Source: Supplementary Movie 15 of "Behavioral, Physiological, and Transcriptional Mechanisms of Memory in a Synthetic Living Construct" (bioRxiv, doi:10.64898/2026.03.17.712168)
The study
The authors make basal Xenobots, self-propelled, roughly spherical bodies without nerves or muscles, from ectodermal explants (animal caps) of Xenopus laevis embryos. Cilia on multiciliated cells across the surface drive their motion. The authors test how day-7 Xenobots respond to chemical stimuli, here an extract of crushed Xenopus embryos.

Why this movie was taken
To map the fluid flow around a representative Xenobot before (left, "- Extract") and after (right, "+ Extract") the stimulus. Carmine particles in the medium were filmed at 33 frames per second on a dissecting microscope, and velocities were computed by particle image velocimetry (PIVlab), over 40 frames according to the caption. This is a computed map, not fluorescence: black arrows show local flow direction; colour shows speed, from dark blue (0.012) to dark red (9.9), in units of 1e-05 m/s, with one colour bar under both panels. The authors call the red, very fast regions "thrusts". No clock or scale bar is visible, and the delay after adding extract is not given.

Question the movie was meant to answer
Does embryo extract affect the speed, direction or spatial arrangement of the flow around the Xenobot, and if so, how?

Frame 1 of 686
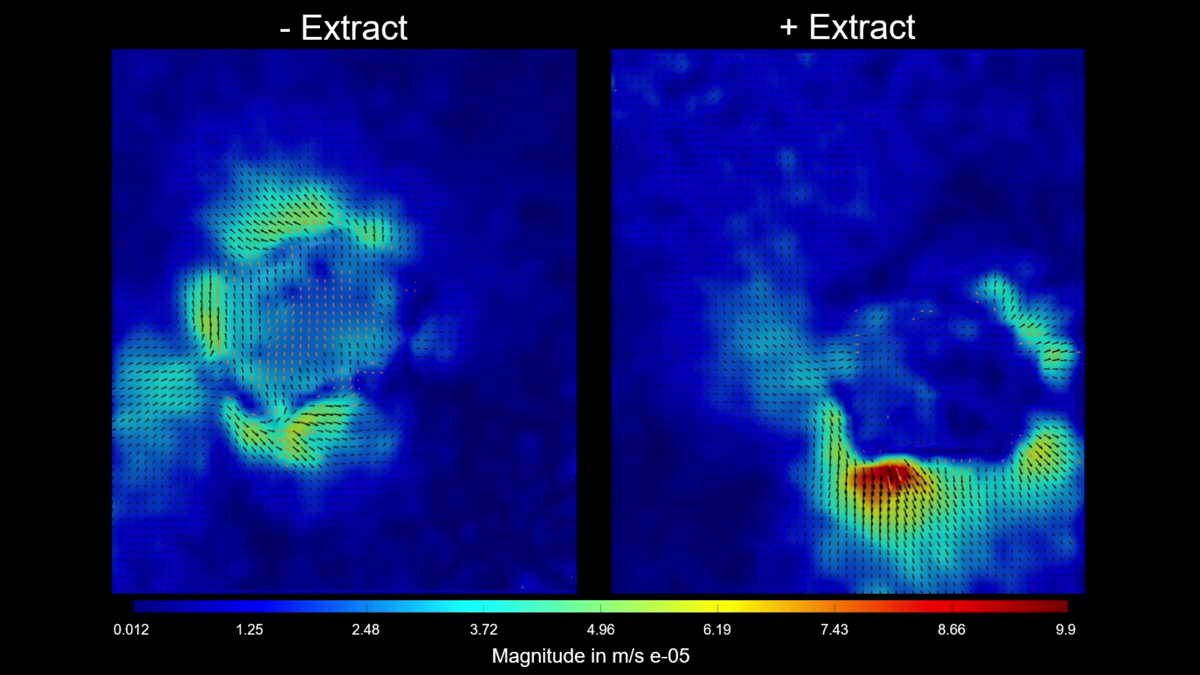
A basal Xenobot is a ball of embryonic frog epidermis with no nerves or muscles, propelled by multiciliated cells scattered among other surface cells. Each such cell carries hundreds of motile cilia [PMC12155070], whose asymmetric strokes drag water along the surface. How the body moves depends on where these cells lie, which way they beat and how hard, since opposing currents partly cancel and unbalanced ones push or turn it. The experiment asks whether embryo extract, probably sensed directly by the epidermal cells, alters that output.

Before extract, the Xenobot drives several separate currents around its margin, mostly about 40–60 µm/s, with quiet gaps between them, suggesting patchy ciliary drive. The lower outlet throws water back and sideways while the upper current leaves the opposite side, so the two partly oppose each other; a slower side stream flows in and divides between them. Vectors across the body nearly all point away from the lower outlet at about 25 µm/s, as expected if the tissue is swimming that way, although many are interpolated.

After extract, the flow is more lopsided: one margin drives a thrust above 85 µm/s that fans outward, while weaker currents persist elsewhere and slower water on another flank runs obliquely toward the body. Faster beating, better coordination or a change in orientation relative to the focal plane could each explain this; the map shows water speed, not cilia, and one frame cannot establish a lasting response.

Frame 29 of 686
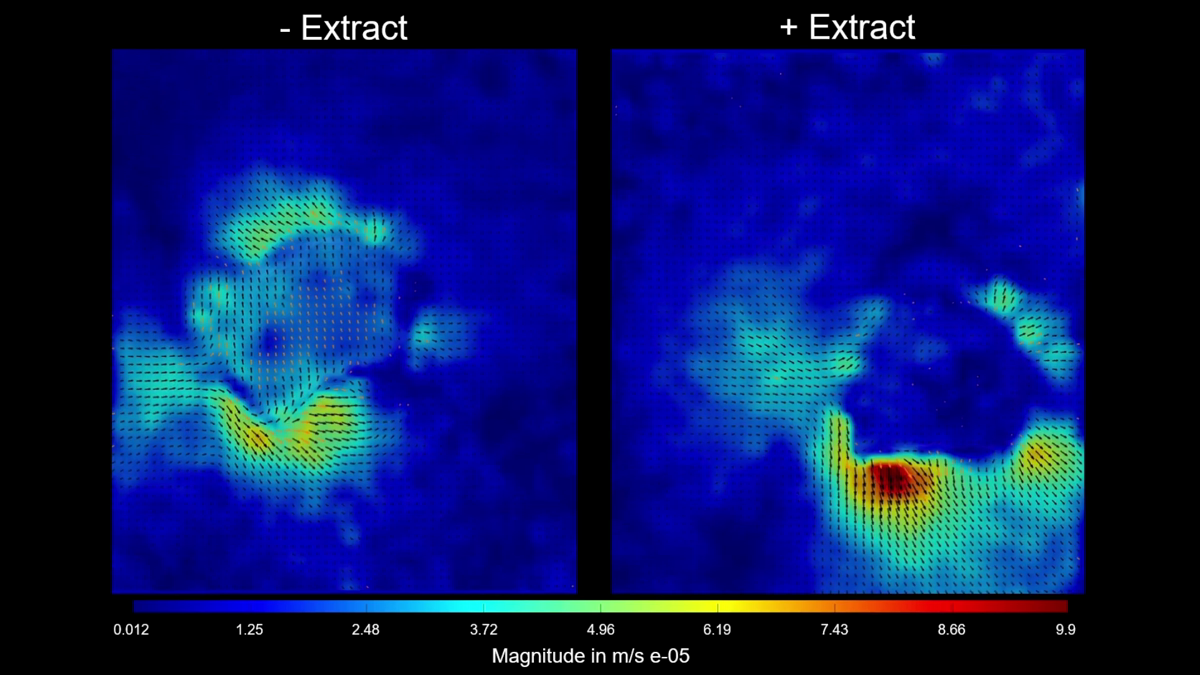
After extract, the Xenobot keeps driving its strong thrust from the same stretch of margin, still near the top of the scale, while a weaker outflow persists on the neighbouring flank. That stability suggests a fixed patch of multiciliated cells beating together, since in Xenopus epidermis basal bodies anchor each cell's stroke direction. The body itself remains slow, so the thrust is mostly water pumped past the tissue rather than tissue movement.

Before extract, the same set of moderate currents persists around the margin. Outflow from one flank strengthens and then partly subsides, and after extract the slower water moving toward the body weakens and recovers. Only two map updates separate these frames, probably a fraction of a second in real time, so I would not call these swings a response. Water at this scale follows ciliary forcing almost instantly, so beat phase sampled at 33 frames per second could produce them, as could uneven carmine seeding.

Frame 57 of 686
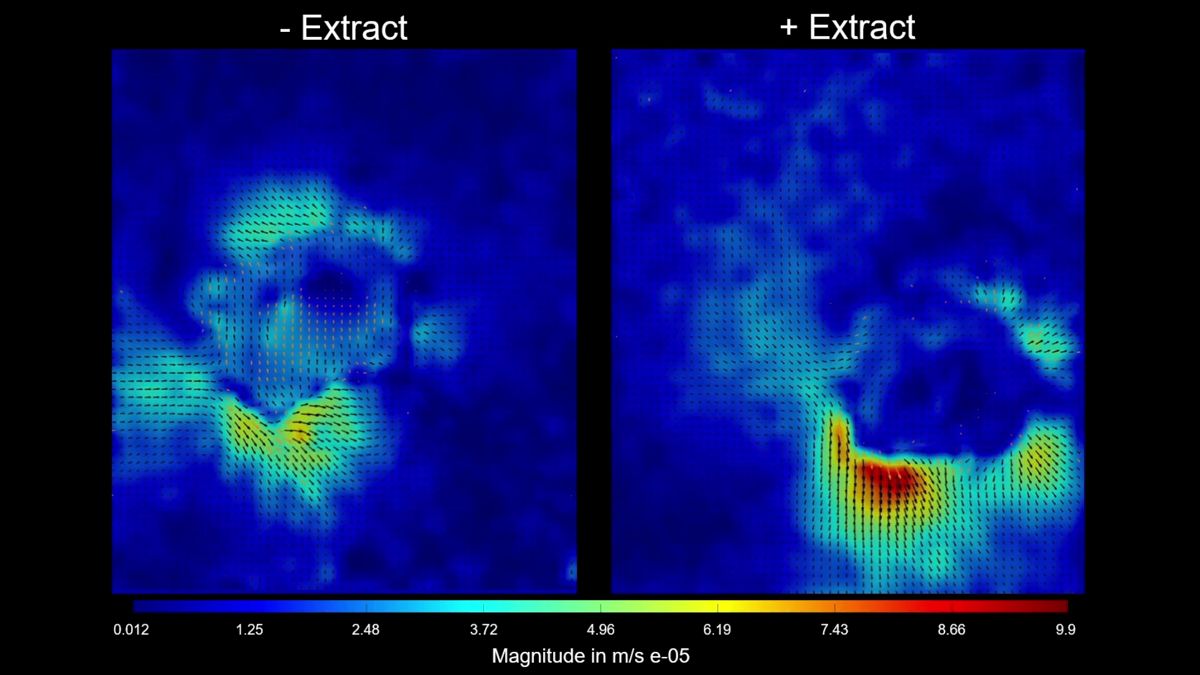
After extract, the Xenobot works like a pump with an intake and an outlet. Its thrust stays anchored to the same margin near the top of the speed scale, first shrinking, then spreading along the edge and fanning out again. Water nearing the neighbouring flank weakens too, then returns as a longer band that bends along the body into the thrust. Expelled water must be replaced, so this slower stream is probably mostly entrained inflow rather than evidence of ciliated cells reversing their stroke. The shared dip and recovery fits one dominant ciliary patch varying in output, though two map updates cannot rule out sampling noise.

Before extract, the Xenobot keeps its several outlets at moderate speed, with no comparable thrust. Mapped motion over its body surges and subsides while the quiet spot shifts, but its vectors keep the same heading, away from the lower outlet. That rules against spinning in the image plane and fits tissue that swims steadily while being measured unevenly, since many of these vectors look interpolated.

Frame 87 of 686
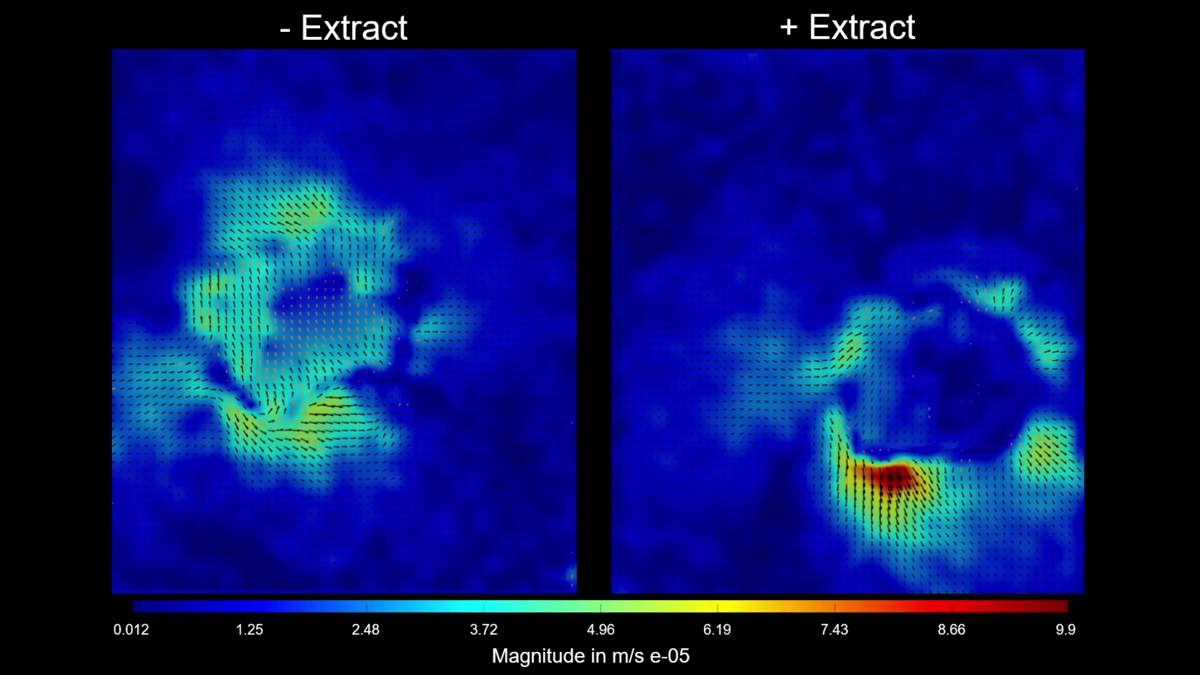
After extract, the Xenobot holds its main thrust at the same margin, still near the top of the scale, while the currents around it are redistributed. The thrust's extension along the edge weakens and its outflow shortens. The long incoming band collapses to a shorter stream, yet a current hugging the flank rises to roughly 50 µm/s, beside a quiet spot separating it from the thrust. A current faster than the water feeding it suggests that ciliated cells there add their own drive, so my earlier picture of one dominant patch with mostly passive inflow was too simple. Probably several patches vary partly independently around one persistent strong pump.

Before extract, the Xenobot's side and upper currents strengthen and join across its body around a quiet core, while its lower outlet weakens slightly and no comparable thrust forms. All this arrives in one map update, so it shows moment-to-moment variability, not a progressive response; focus or particle seeding could contribute.

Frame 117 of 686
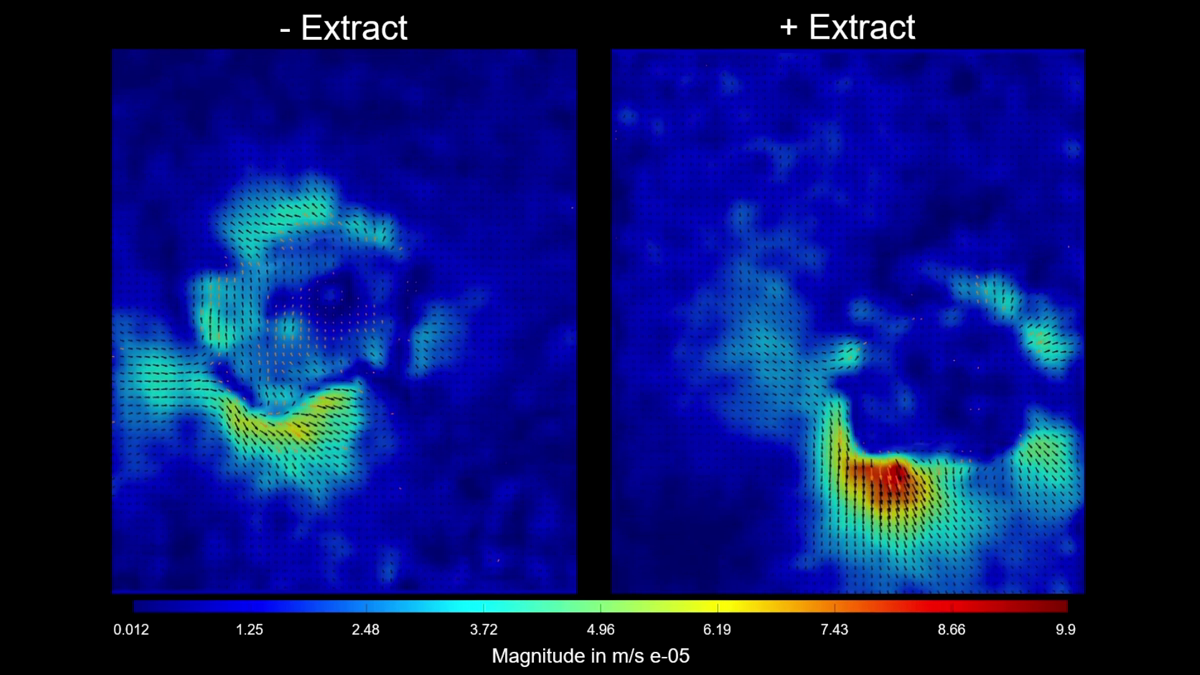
After extract, the Xenobot's strong pump draws on more of the surrounding water. Its thrust holds near the top of the scale at the same margin and widens, and the current along the adjoining edge strengthens to roughly 60 µm/s. Slow water on that side now comes from farther away and bends obliquely toward this edge, while the current that had hugged the upper flank shrinks to a small core. The two streams part near the same corner of the body, probably because ciliated cells on either side of it beat in diverging directions. The surviving core is still faster than the water reaching it, which keeps local ciliary drive there plausible, though the longer flank current was short-lived.

Before extract, the lower outlet strengthens, then eases to about 60 µm/s, while motion mapped over the body subsides. No comparable thrust appears, so the contrast between panels persists through two further map updates, despite fluctuations in both.

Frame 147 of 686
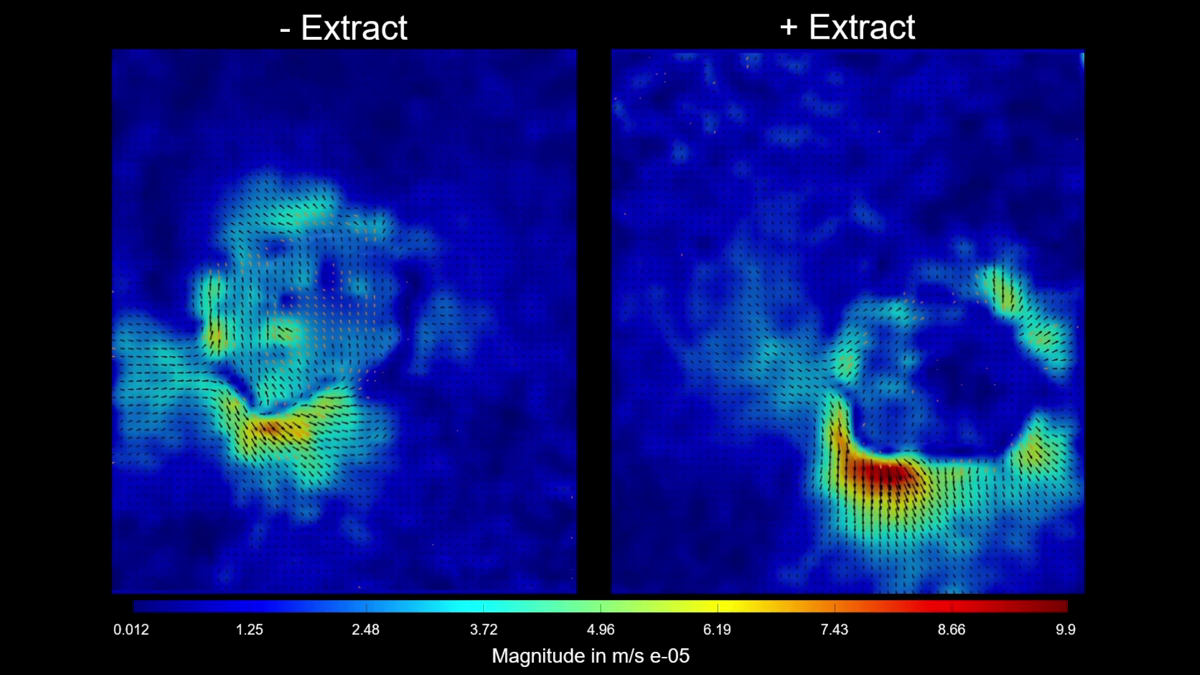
After extract, the Xenobot's dominant pump varies in output but does not move. Its fastest zone contracts over the first two map updates, then broadens along the same margin at the top of the scale. The adjoining edge reaches about 70–75 µm/s, and the opposite upper flank rises to about 60. The small current at the dividing corner strengthens, fades and re-forms along the flank, which fits several anchored ciliary patches fluctuating partly independently, though sampling noise remains possible.

Before extract, the Xenobot's lower outlet develops a small core near 75–80 µm/s. My contrast between thrust and no thrust was therefore too sharp: the tissue could already pump fast locally, and extract may enlarge or sustain such output rather than create it. Motion mapped over the body surges and subsides within single updates, but most vectors still point away from the lower outlet, so the tissue is probably swimming that way rather than rotating.

After extract, the fast water runs straight out from its margin, and the current beside it turns outward as well. The thrust is thus expelled water, which should push the body the opposite way.

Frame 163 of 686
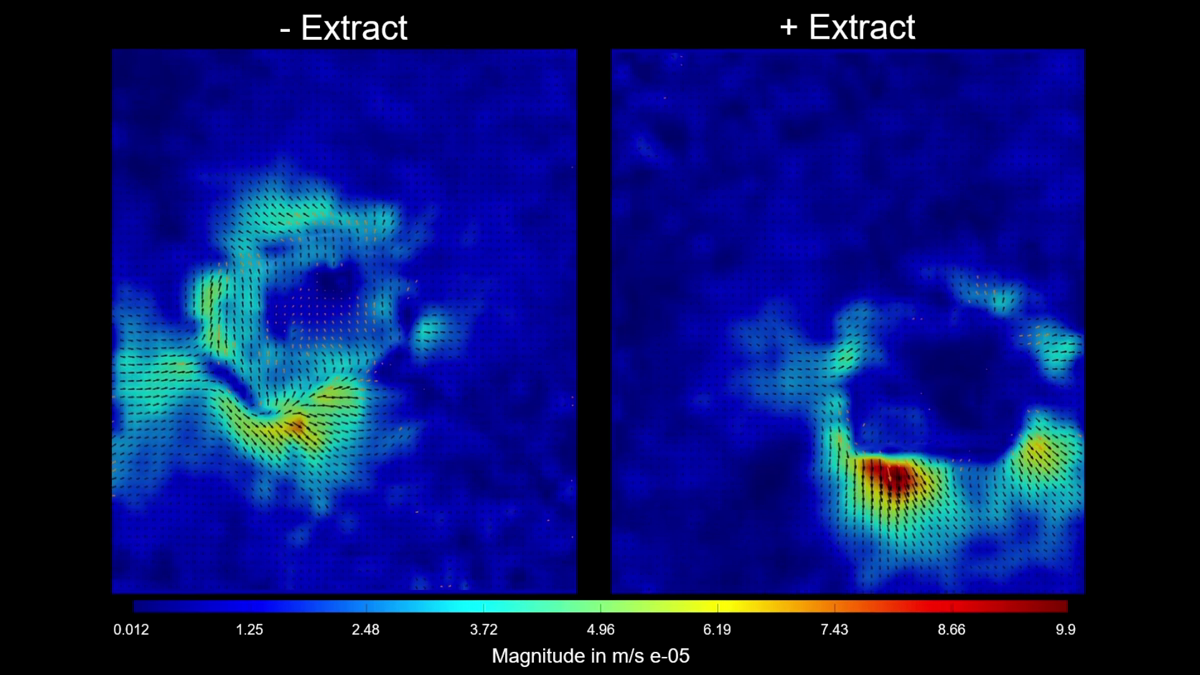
After extract, the Xenobot keeps its strongest pump running while most other currents subside. In this interval's single map update, the thrust narrows but stays at the top of the scale on the same margin. The adjoining edge falls to roughly 50–60 µm/s, the upper flank falls to about 40, and the incoming stream shortens. A second current farther along the thrust side instead strengthens slightly, to about 60, and a slower gap now separates it from the thrust. Opposite changes in neighbouring currents fit separately driven ciliary patches.

The thrust's fastest core outlasts much of the visible inflow, so some replacement water may come from above or below the imaged plane. Faint motion over the body disappears along with scattered flow far away, so some of it was probably measurement noise.

Before extract, a quiet core reappears over the body, while the tissue's lower current holds a smaller peak near 75 µm/s, shifted slightly along the margin. Extract's clearest association remains a larger, steadier thrust.

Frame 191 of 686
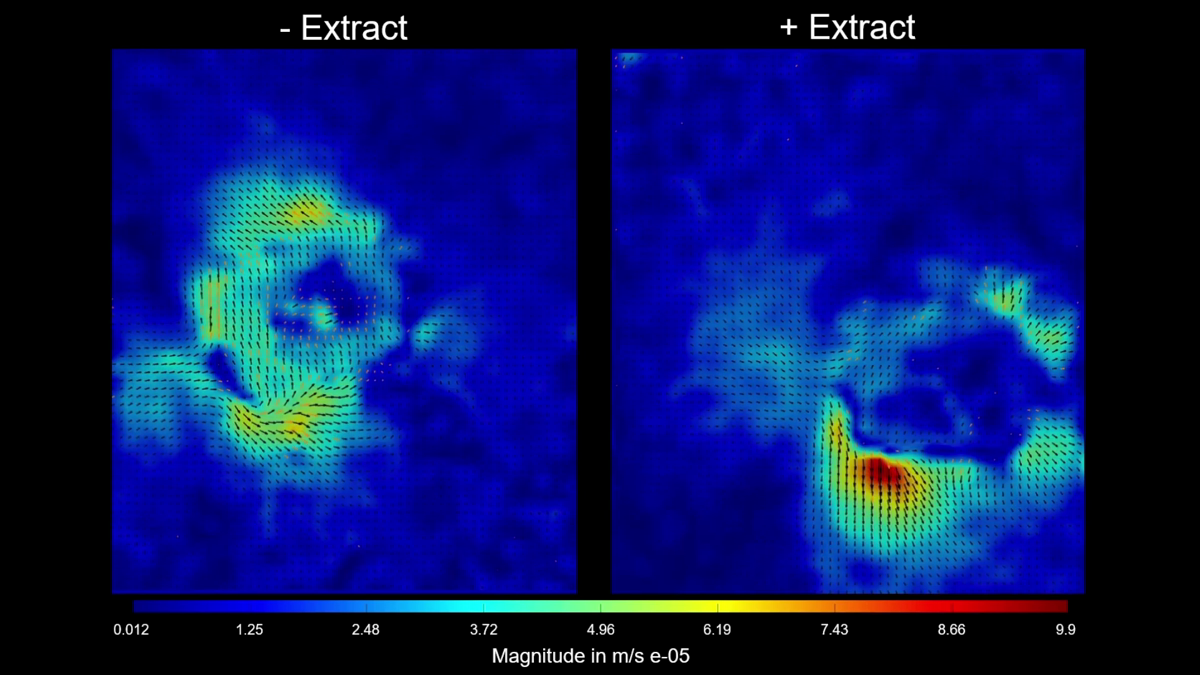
After extract, the Xenobot keeps its main pump on the same margin while the currents around it shift again, all in one map update. The thrust's core shrinks slightly but still reaches the top of the scale, and the adjoining edge rises to about 70 µm/s. The farther current on that side drops to roughly 45, whereas the upper flank recovers to about 60. Separate ciliary patches varying around one persistent pump still explain this best.

The slow incoming stream returns much broader as the edge speeds up, so these two probably belong to one pumping unit even though the thrust's core does not grow with them. The fast core at the dividing corner disappears, leaving water no faster than the stream feeding it, which weakens my case for steady ciliary drive there. Faint motion over the body returns, continuous with this stream, so some of it may be water crossing the surface.

Before extract, the upper current strengthens to about 65 µm/s as the lower peak falls to a similar speed. Output is thus spread more evenly around the tissue, with no dominant thrust.

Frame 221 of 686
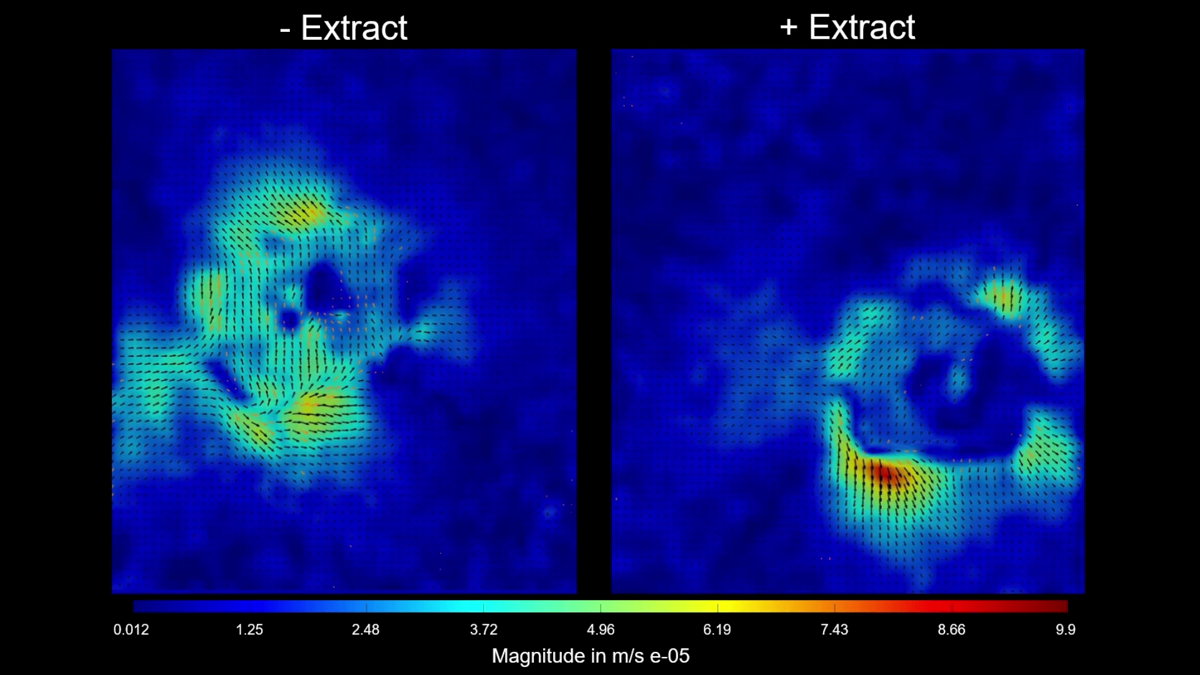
After extract, the Xenobot's main pump surges and then contracts over two map updates without leaving its margin. In the surge the thrust's fastest zone widens, its flow reaches farther from the body, and the current farther along that side climbs to about 60 µm/s, while one of the upper flank's two cores nearly vanishes. The pattern then reverses: the thrust shrinks, though it still peaks near 90, and the lost core returns at about 65. Opposite swings on opposite sides fit separate ciliary patches, but slight rocking of the body could also do this. A faint rise in distant flow during the surge hints at some whole-field motion, too small to explain the lost core.

At the dividing corner, water at about 45 µm/s re-forms as the incoming stream fades to about 20, restoring some support for intermittent ciliary drive there.

Before extract, flow shrinks to the Xenobot's rim, then spreads over the body again. Its upper and lower currents both end near 65, so output remains shared among several outlets.

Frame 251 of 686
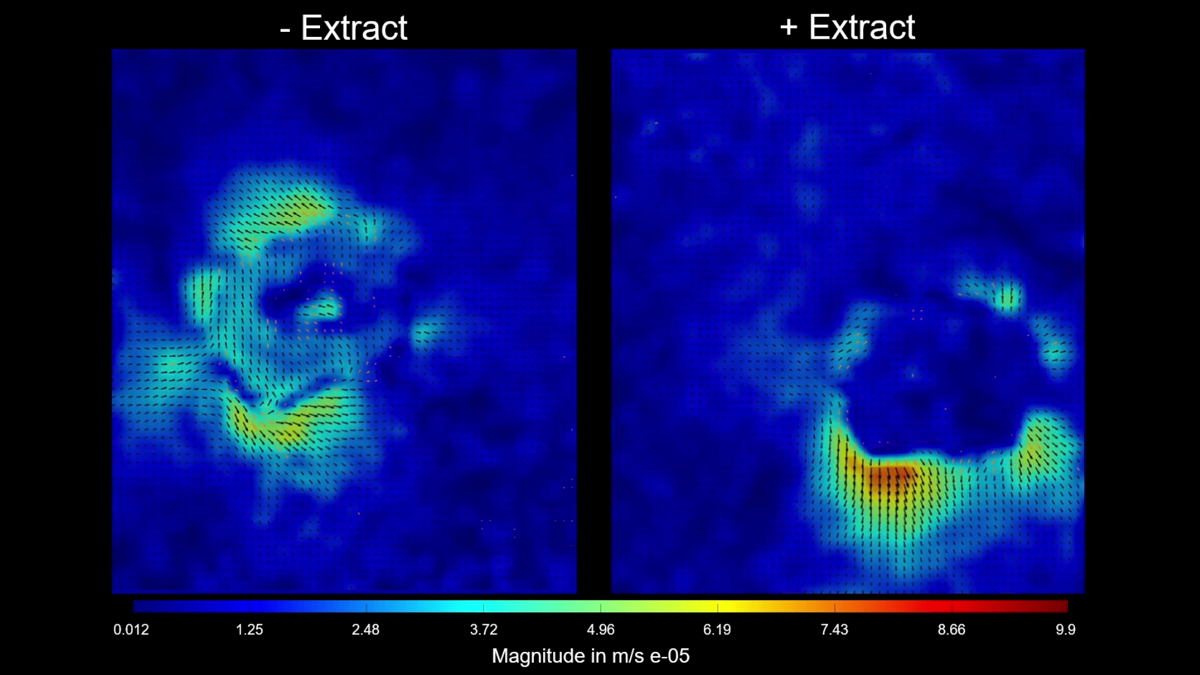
After extract, the Xenobot's main pump surges again, then eases without giving up its margin. In the surge the thrust's core enlarges, the adjoining edge reaches about 70 µm/s, and the incoming stream broadens and quickens to about 40, while the upper flank's fastest core vanishes. At the next map update that core partly returns, near 50, and the stream shrinks to a trace; the thrust loses most of its fast area but still peaks in the 80s. Thrust, edge and intake thus rise and fall together, as one pumping stretch and the water it entrains should. The body ends almost still in the map, but dark tissue offers few features to track, so slow swimming could go unmeasured.

Before extract, a spot over the Xenobot's body jumps to about 70 µm/s, then drops to 45, probably a passing particle or bad vectors. Its lower currents merge, ending near 60–65, and its upper current changes little.

